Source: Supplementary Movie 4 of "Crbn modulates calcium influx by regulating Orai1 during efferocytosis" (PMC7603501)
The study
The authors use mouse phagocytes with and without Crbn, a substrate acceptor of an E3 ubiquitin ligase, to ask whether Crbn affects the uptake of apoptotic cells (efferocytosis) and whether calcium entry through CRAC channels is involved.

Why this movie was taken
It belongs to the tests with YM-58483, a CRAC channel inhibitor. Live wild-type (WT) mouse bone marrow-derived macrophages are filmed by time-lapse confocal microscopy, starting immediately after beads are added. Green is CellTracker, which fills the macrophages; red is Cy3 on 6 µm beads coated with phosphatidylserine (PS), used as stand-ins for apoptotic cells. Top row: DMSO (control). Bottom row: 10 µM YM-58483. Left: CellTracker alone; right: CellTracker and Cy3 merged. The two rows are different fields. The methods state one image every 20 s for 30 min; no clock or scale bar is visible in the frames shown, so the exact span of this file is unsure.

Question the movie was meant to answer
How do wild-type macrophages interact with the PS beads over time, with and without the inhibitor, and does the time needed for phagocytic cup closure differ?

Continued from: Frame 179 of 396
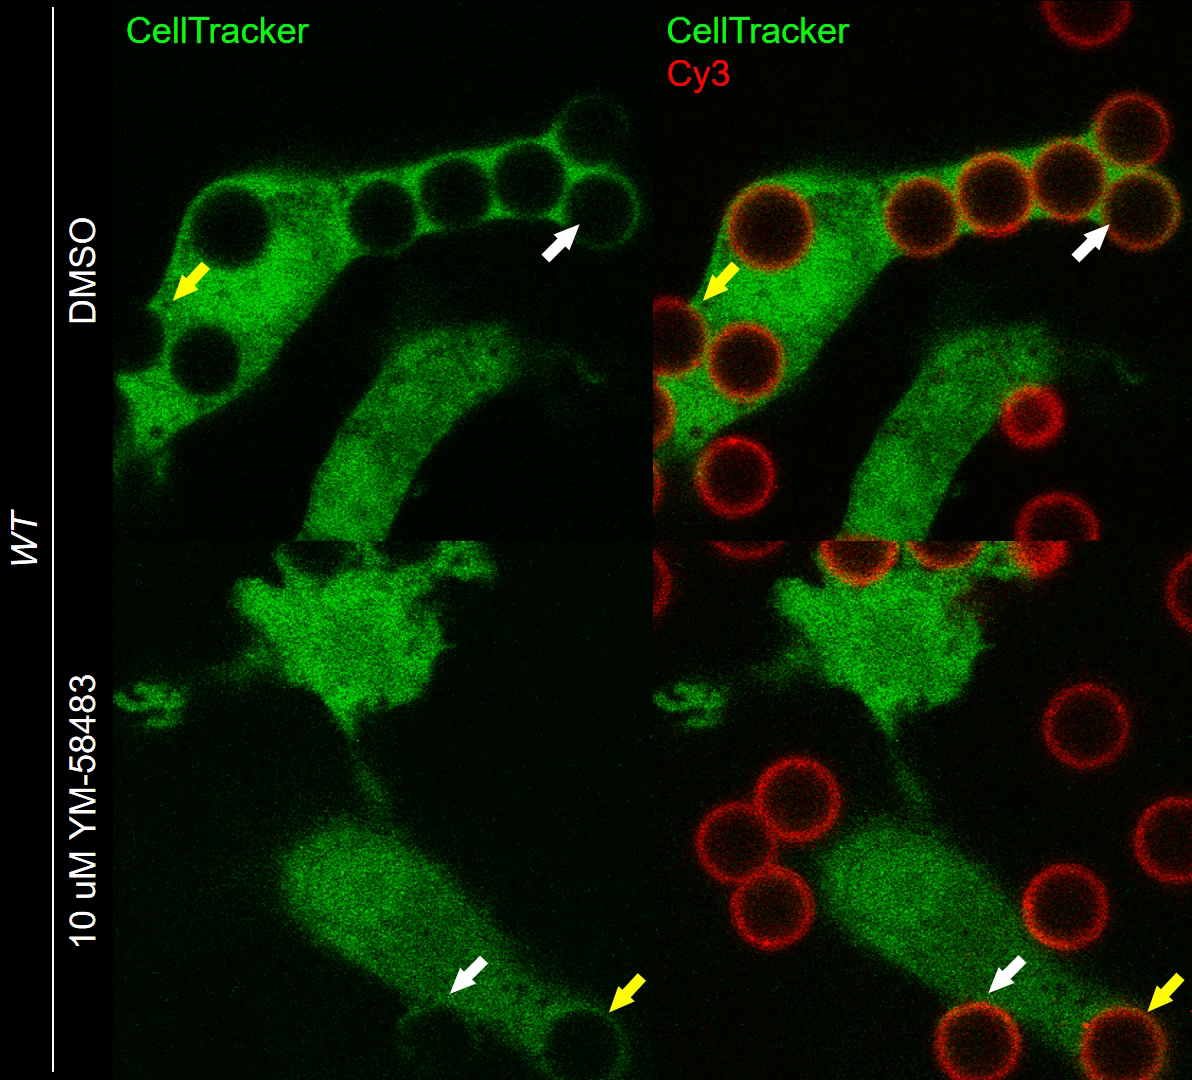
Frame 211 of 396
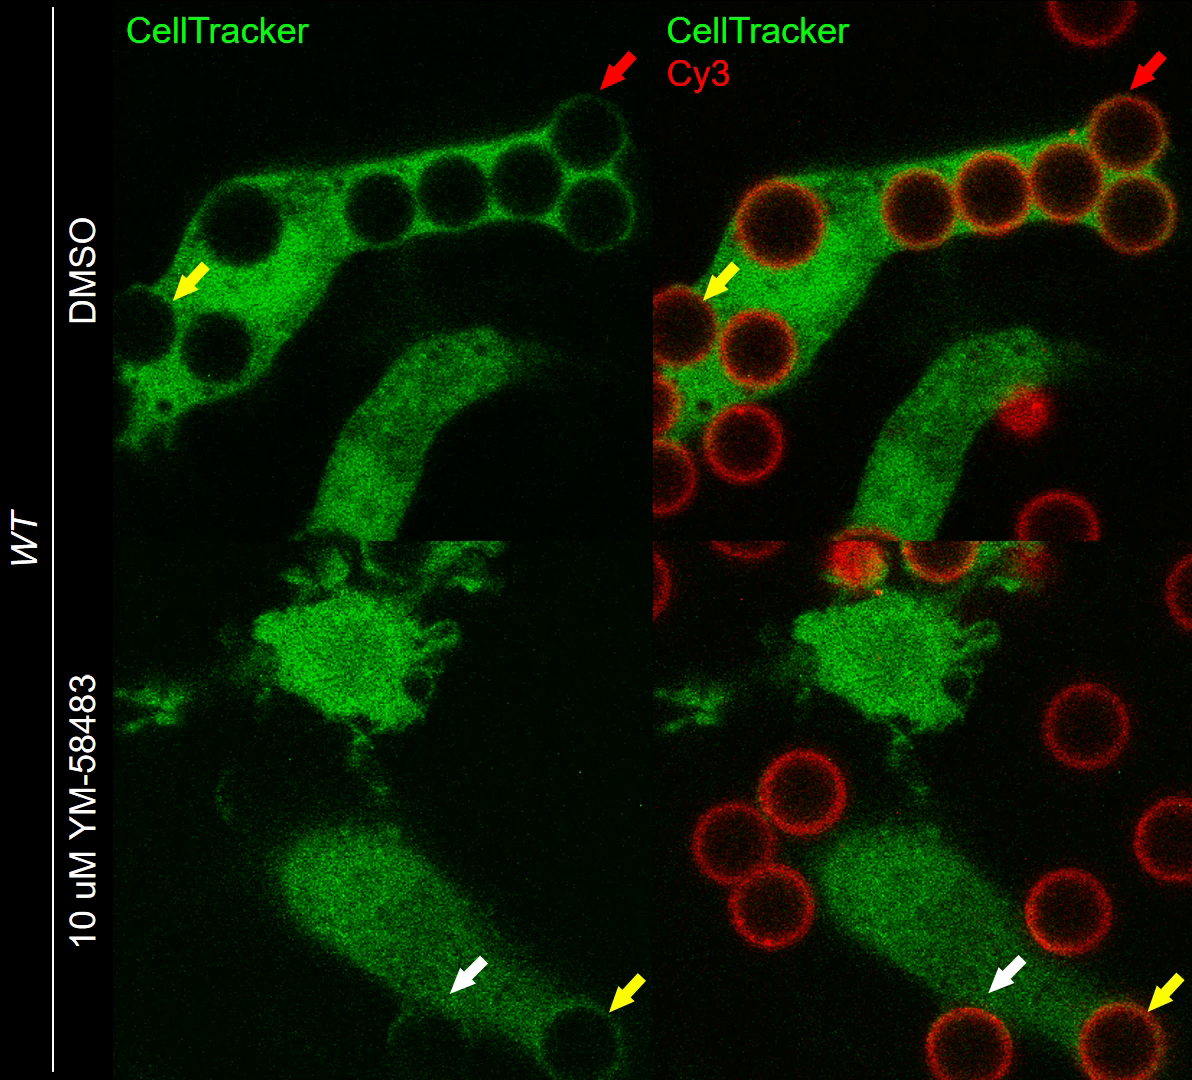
The left-hand DMSO macrophage is finishing the chain. The fourth bead's arrow disappears, suggesting closure by the authors' scoring, and marking passes to the fifth bead, whose faint arc becomes a nearly complete rim as cytoplasm fills its junction with the third and fourth. At the rear, cytoplasm lines more of the marked bead, but that cup remains scored as open. Engulfing several targets has not visibly exhausted this cell.

The other DMSO macrophage develops small CellTracker-free vacuoles near its tip, several of which then fade from this plane. They may be macropinosomes, though its empty ruffles were not seen sealing into them.

With YM-58483, the first marked cup finally advances: a thin sheet now runs down both sides of its bead, briefly lining all of the edge in view before it thins again on one side. The second bead is rimmed wherever it lies inside the field. Both stay marked, so the authors do not yet score them as closed. The upper cell's body pulls back from its beads, so the earlier pocket has not matured visibly here. It nevertheless extends looped ruffles, and a faint arc appears on one bead of the three-bead cluster beside the lower cell. Membrane extension therefore continues under the inhibitor, late and unevenly, rather than stalling.

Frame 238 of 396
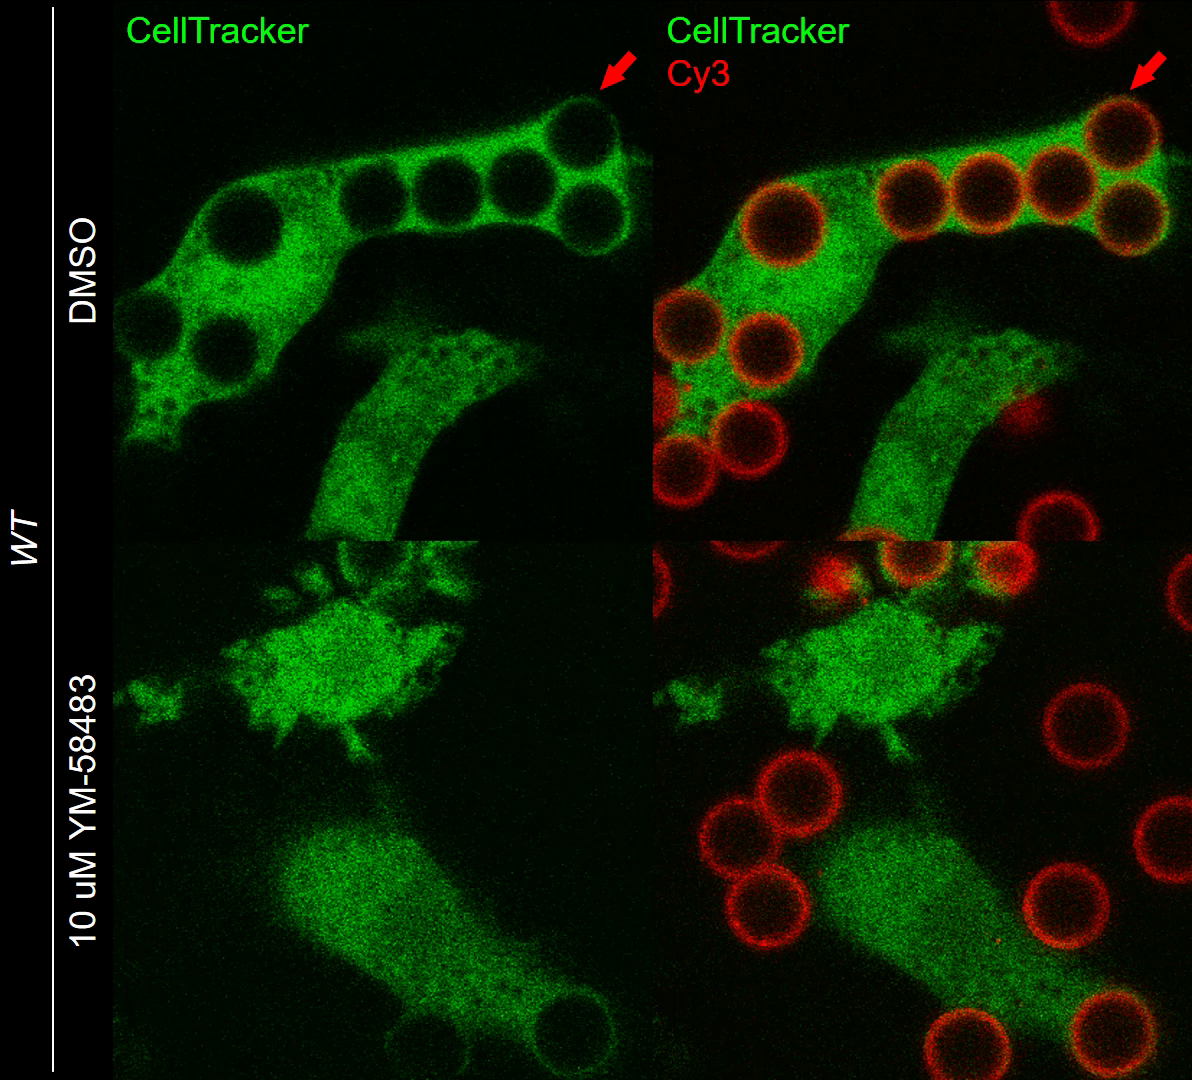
The left-hand DMSO macrophage is consolidating its captures. CellTracker-filled cytoplasm thickens along the chain and around the fourth-fifth bead junction, then sends a small projection beyond it. The chain and rear beads shift slightly toward the cell's centre, consistent with cargo being drawn inward, probably by actomyosin or microtubule motors. The fifth cup remains marked.

The other DMSO cell spreads a thin lamella as small vacuoles accumulate at its tip. Their persistence makes fluid uptake by macropinocytosis more plausible, although their origin is unseen.

With YM-58483, both marked cups now reach the authors' end point: their arrows vanish, together with the DMSO rear arrow. The second bead has a firm rim on every side in view, and the first a much thinner but nearly continuous one. Part of all three beads still lies outside the field, so closure is not proven there. The upper cell's loops give way to shorter, jagged ruffles, and cytoplasm lines a bead beyond its margin. The faint arc on the clustered bead disappears, so that contact did not progress here. Inhibited cells can still wrap beads, but late and with thin sheets.

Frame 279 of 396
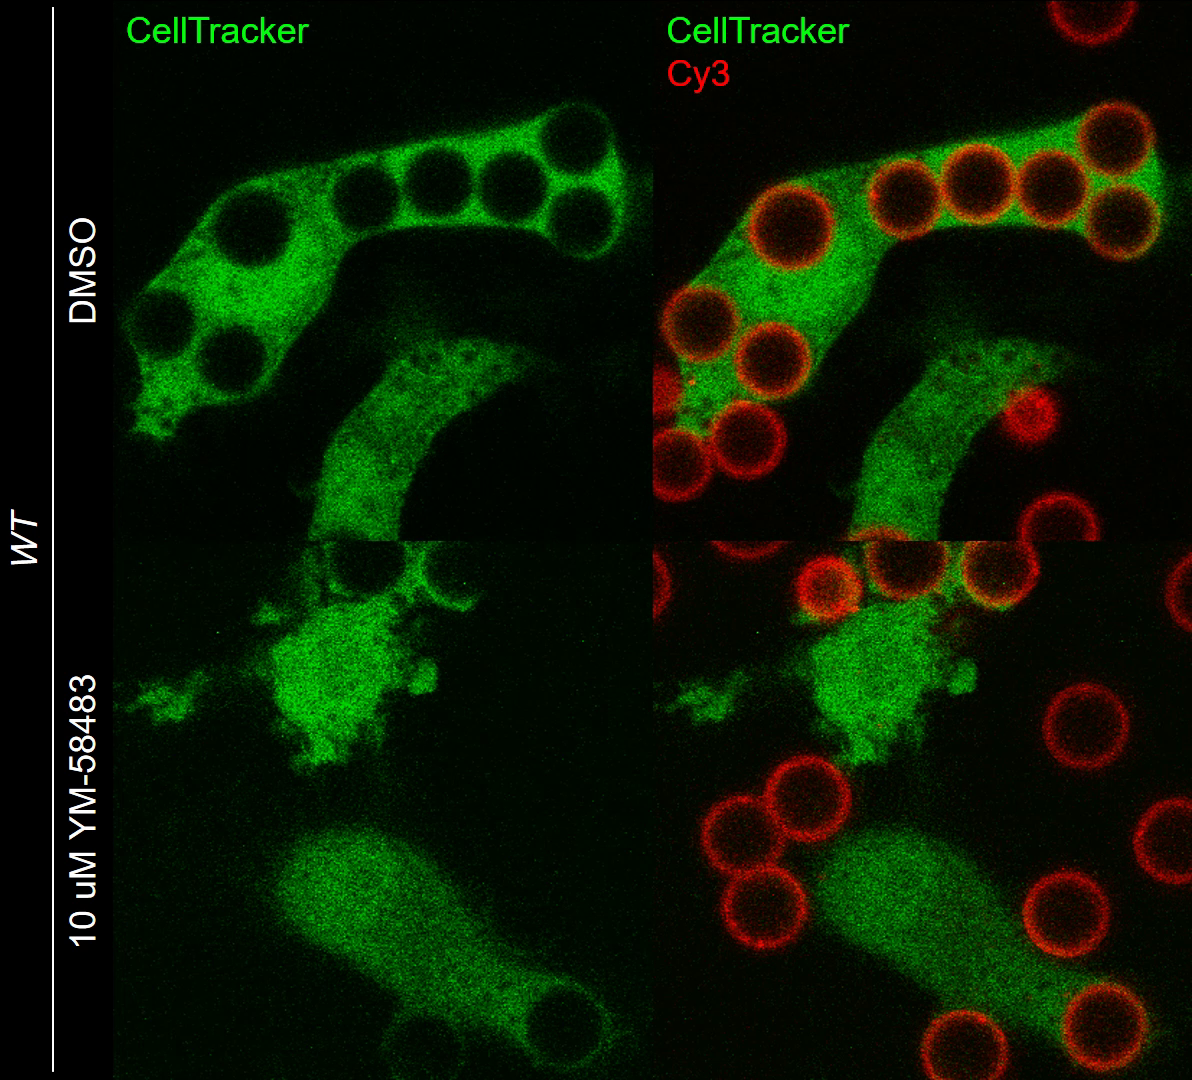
The left-hand DMSO macrophage is gathering its captured beads inward. Chain and rear beads move toward each other by a small distance as its tail shortens, probably through actomyosin contraction or motor-driven phagosome transport. This also brings the outer rear bead fully into the field, and CellTracker lines its exposed side too, so that cup looks closed in this plane. The fifth bead's arrow disappears early, with its thin rim looking continuous. Two beads touching the tail remain unwrapped, so contact alone does not guarantee uptake.

The other DMSO cell keeps its tip vacuoles while its lamella fades, and a bead coming into focus beside that tip gains no cup. Its opposite end, however, is slightly hollowed over a bead cut off by the field edge.

With YM-58483, the upper cell pulls in its jagged ruffles, narrows, and extends cytoplasm to the beads above it, where arcs become clearer on at least two. These cups are therefore probably its own, with earlier connections out of plane, though another cell could contribute. The lower cell's better-wrapped bead shifts slightly inward, while its neighbour keeps a thin but nearly continuous outline: inhibited uptake remains uneven rather than absent.

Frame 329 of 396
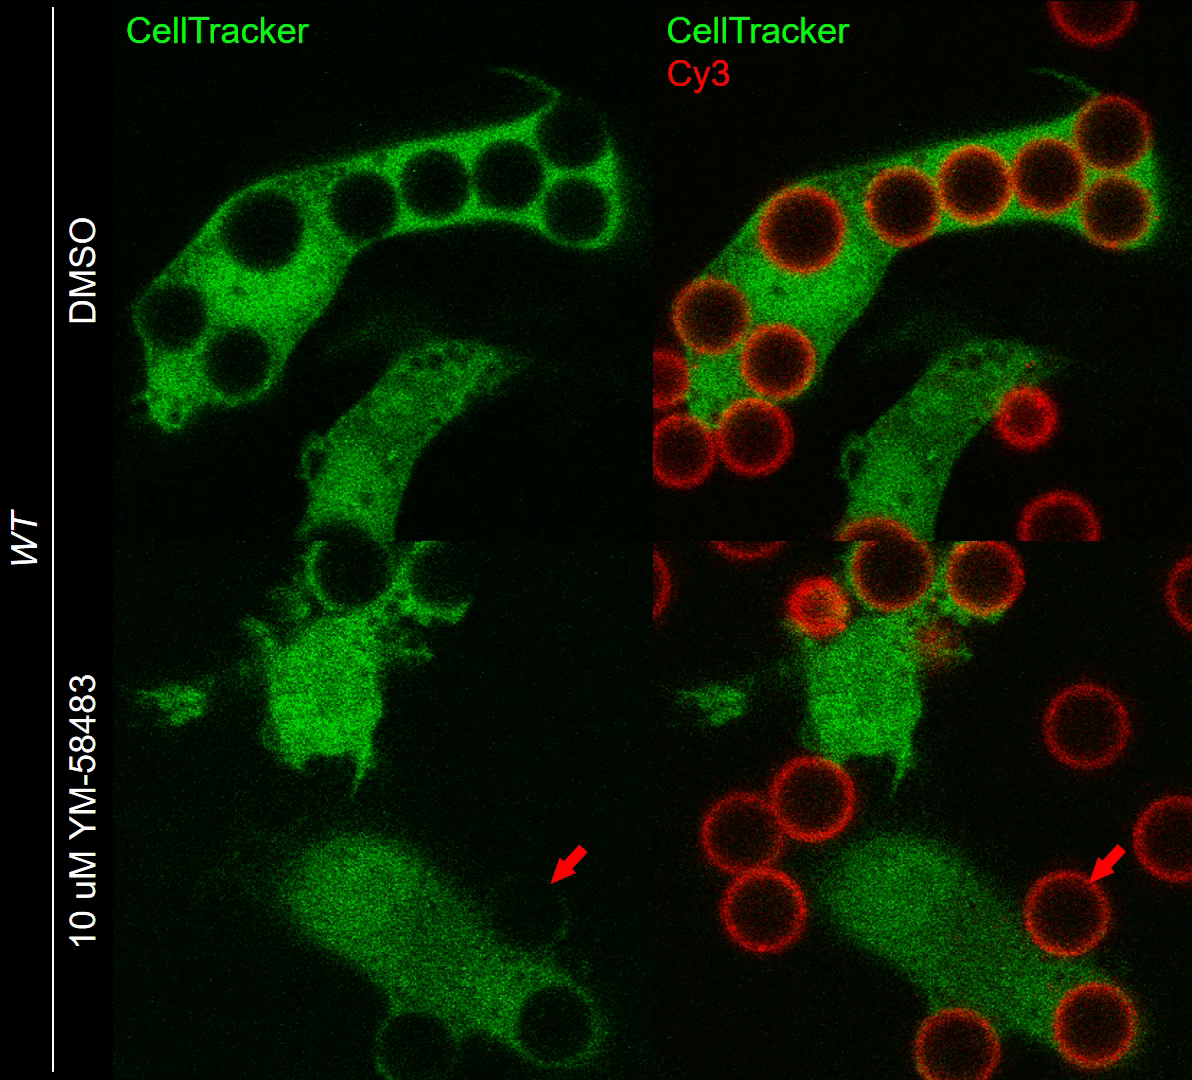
The inhibited macrophages are still making cups, but late. With YM-58483, the lower cell starts on the flank bead it has touched for much of the movie: the authors mark it, and a faint CellTracker arc reaches its outer side. Cytoplasm also rises more clearly around the long-lagging bead, while the better-wrapped one shifts slightly inward. Blocking calcium entry may thus slow cup initiation and extension without abolishing them. The upper cell smooths its margin, leaves a narrow spike, probably a ruffle edge or retraction fibre, and draws a bead toward itself as its rim fills in.

In DMSO, the loaded macrophage is losing one of its cups. The thin outer rim of the fifth bead, continuous early in this interval, breaks, and a fine process rises from the cup's lip, perhaps part of the same sheet peeling away. The other chain beads stay enclosed. Its neighbour raises a curved ruffle that folds into a loop and shrinks to a small ring at the flank. This strengthens the case for macropinocytosis, although sealing is not resolved. That cell's far end also cups more deeply over the bead at the field edge, with cytoplasm on both sides of the part in view.

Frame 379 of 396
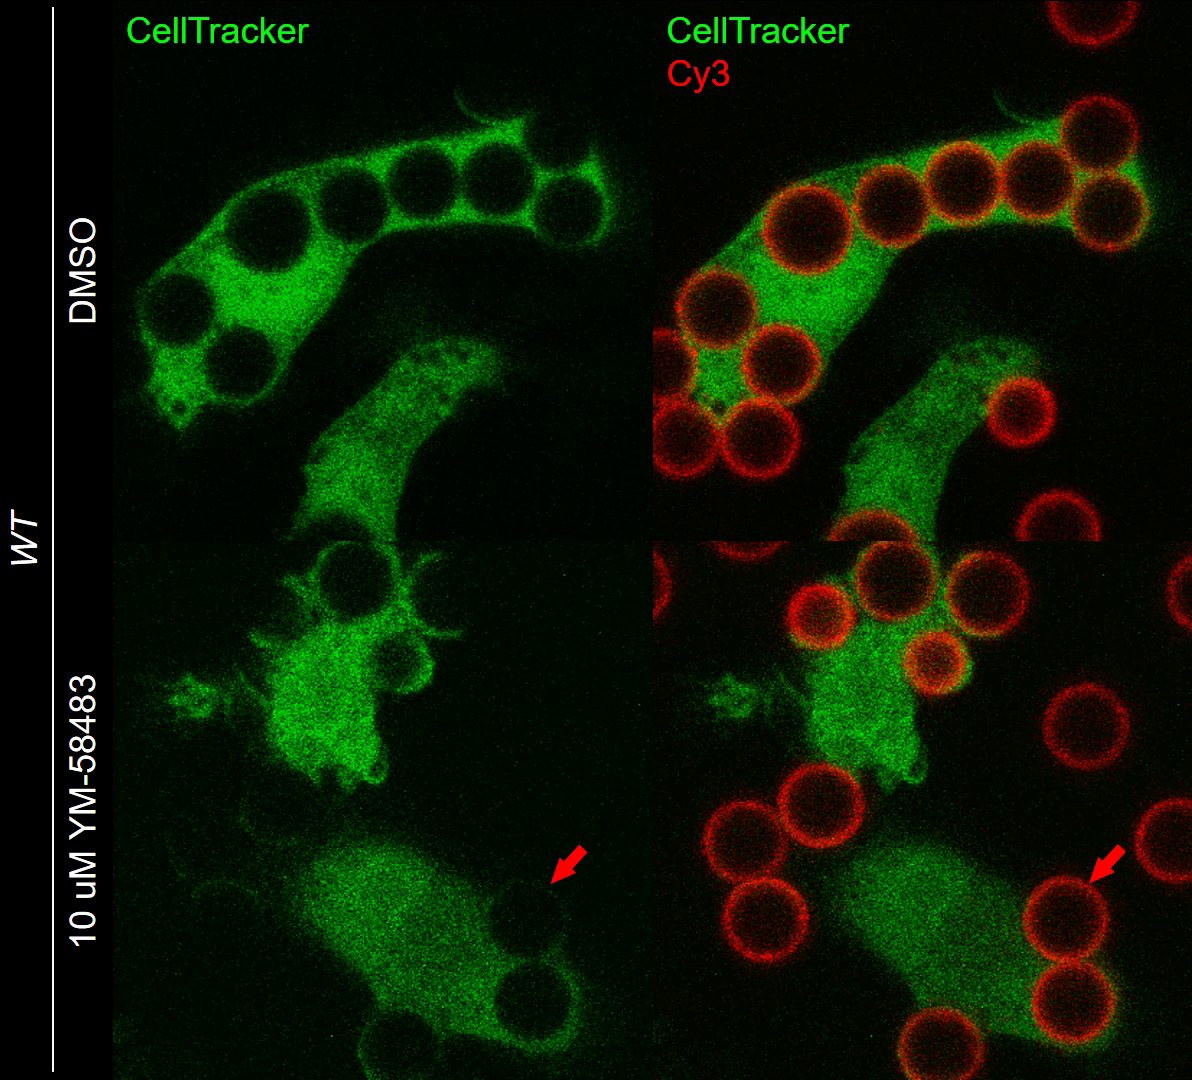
With YM-58483, cup formation continues late and spreads to new targets. The upper macrophage turns jagged lobes at its flank into a rounded, nearly complete cup around a bead as that bead comes into focus. It also draws the bead above inward, while lobes beside a third bead thin into open arcs. Its lower spike folds into a small loop, so it was more likely a ruffle edge than a retraction fibre. The lower cell's sheet closes round the marked flank bead within about a minute and a half, leaving a faint, nearly complete outline that later dims in places, yet the bead stays marked. Very thin arcs also appear on the neighbouring three-bead cluster, probably from the same cell, so the contact that lost its arc earlier was not abandoned for good. Blocking CRAC channels therefore does not prevent membrane from following PS; sealing could be the slower step.

In DMSO, most captured beads remain enclosed, but the terminal chain bead's cup opens steadily: the gap in its outer rim widens and the cup's lips draw back along its sides. The bead itself stays sharp, so retreat fits better than a focal shift. The second cell's flank ring narrows and sinks into its margin, and the bead beside its tip still lacks a clear cup.

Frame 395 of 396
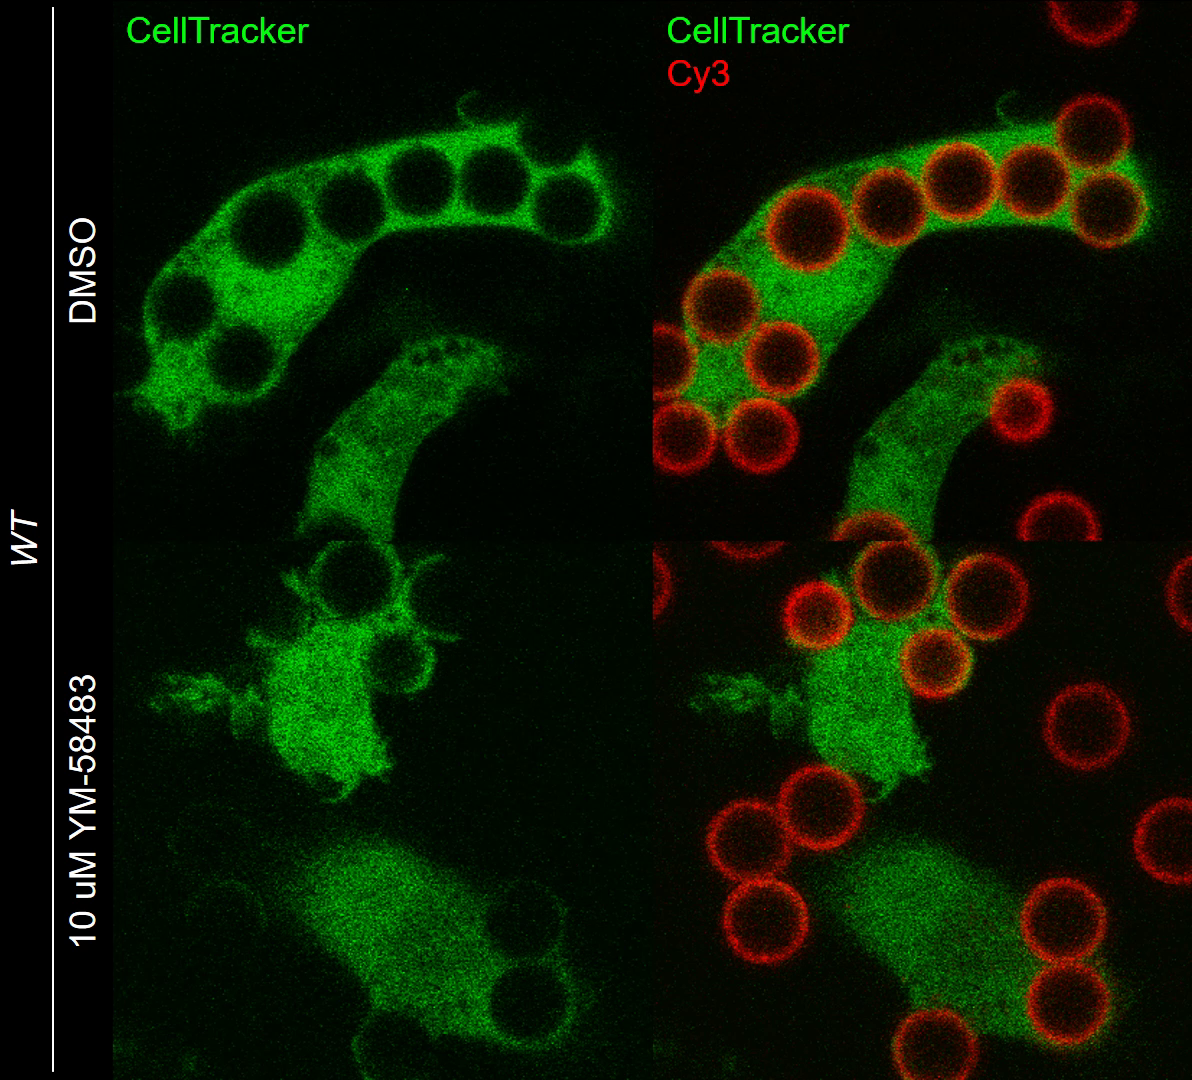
The inhibited macrophages end the movie still working on their cups. With YM-58483, the lower cell keeps the thin, nearly complete CellTracker outline on its flank bead, and the arrow disappears at the very end. This may be late closure, but the sheet is faint and sealing is unproven. Thin arcs persist on the three-bead cluster. The upper cell's flank cup persists around its bead, while its lower loop opens into jagged lobes and a curved ruffle reaches toward a neighbouring bead. A ruffle on its opposite side thickens, so protrusion is clearly still active.

In DMSO, the loaded macrophage keeps most of its cargo, draws the outer rear bead slightly inward and spreads its tail between the beads there. The terminal chain bead's cup stays wide open, so that engulfment has probably been undone. Its neighbour's tip vacuoles sharpen, and a larger one now lies just inside the flank where the ruffle ring sank. This is the best sign that its empty ruffles close into macropinosomes. It makes no clear cup on the bead beside its tip, but its far end stays hollowed around the bead at the field edge.

Overall, these cells fit slower, uneven cup progression when CRAC entry is blocked, not loss of wrapping. With so few cells and such variable controls, closure times need scoring across many cups.

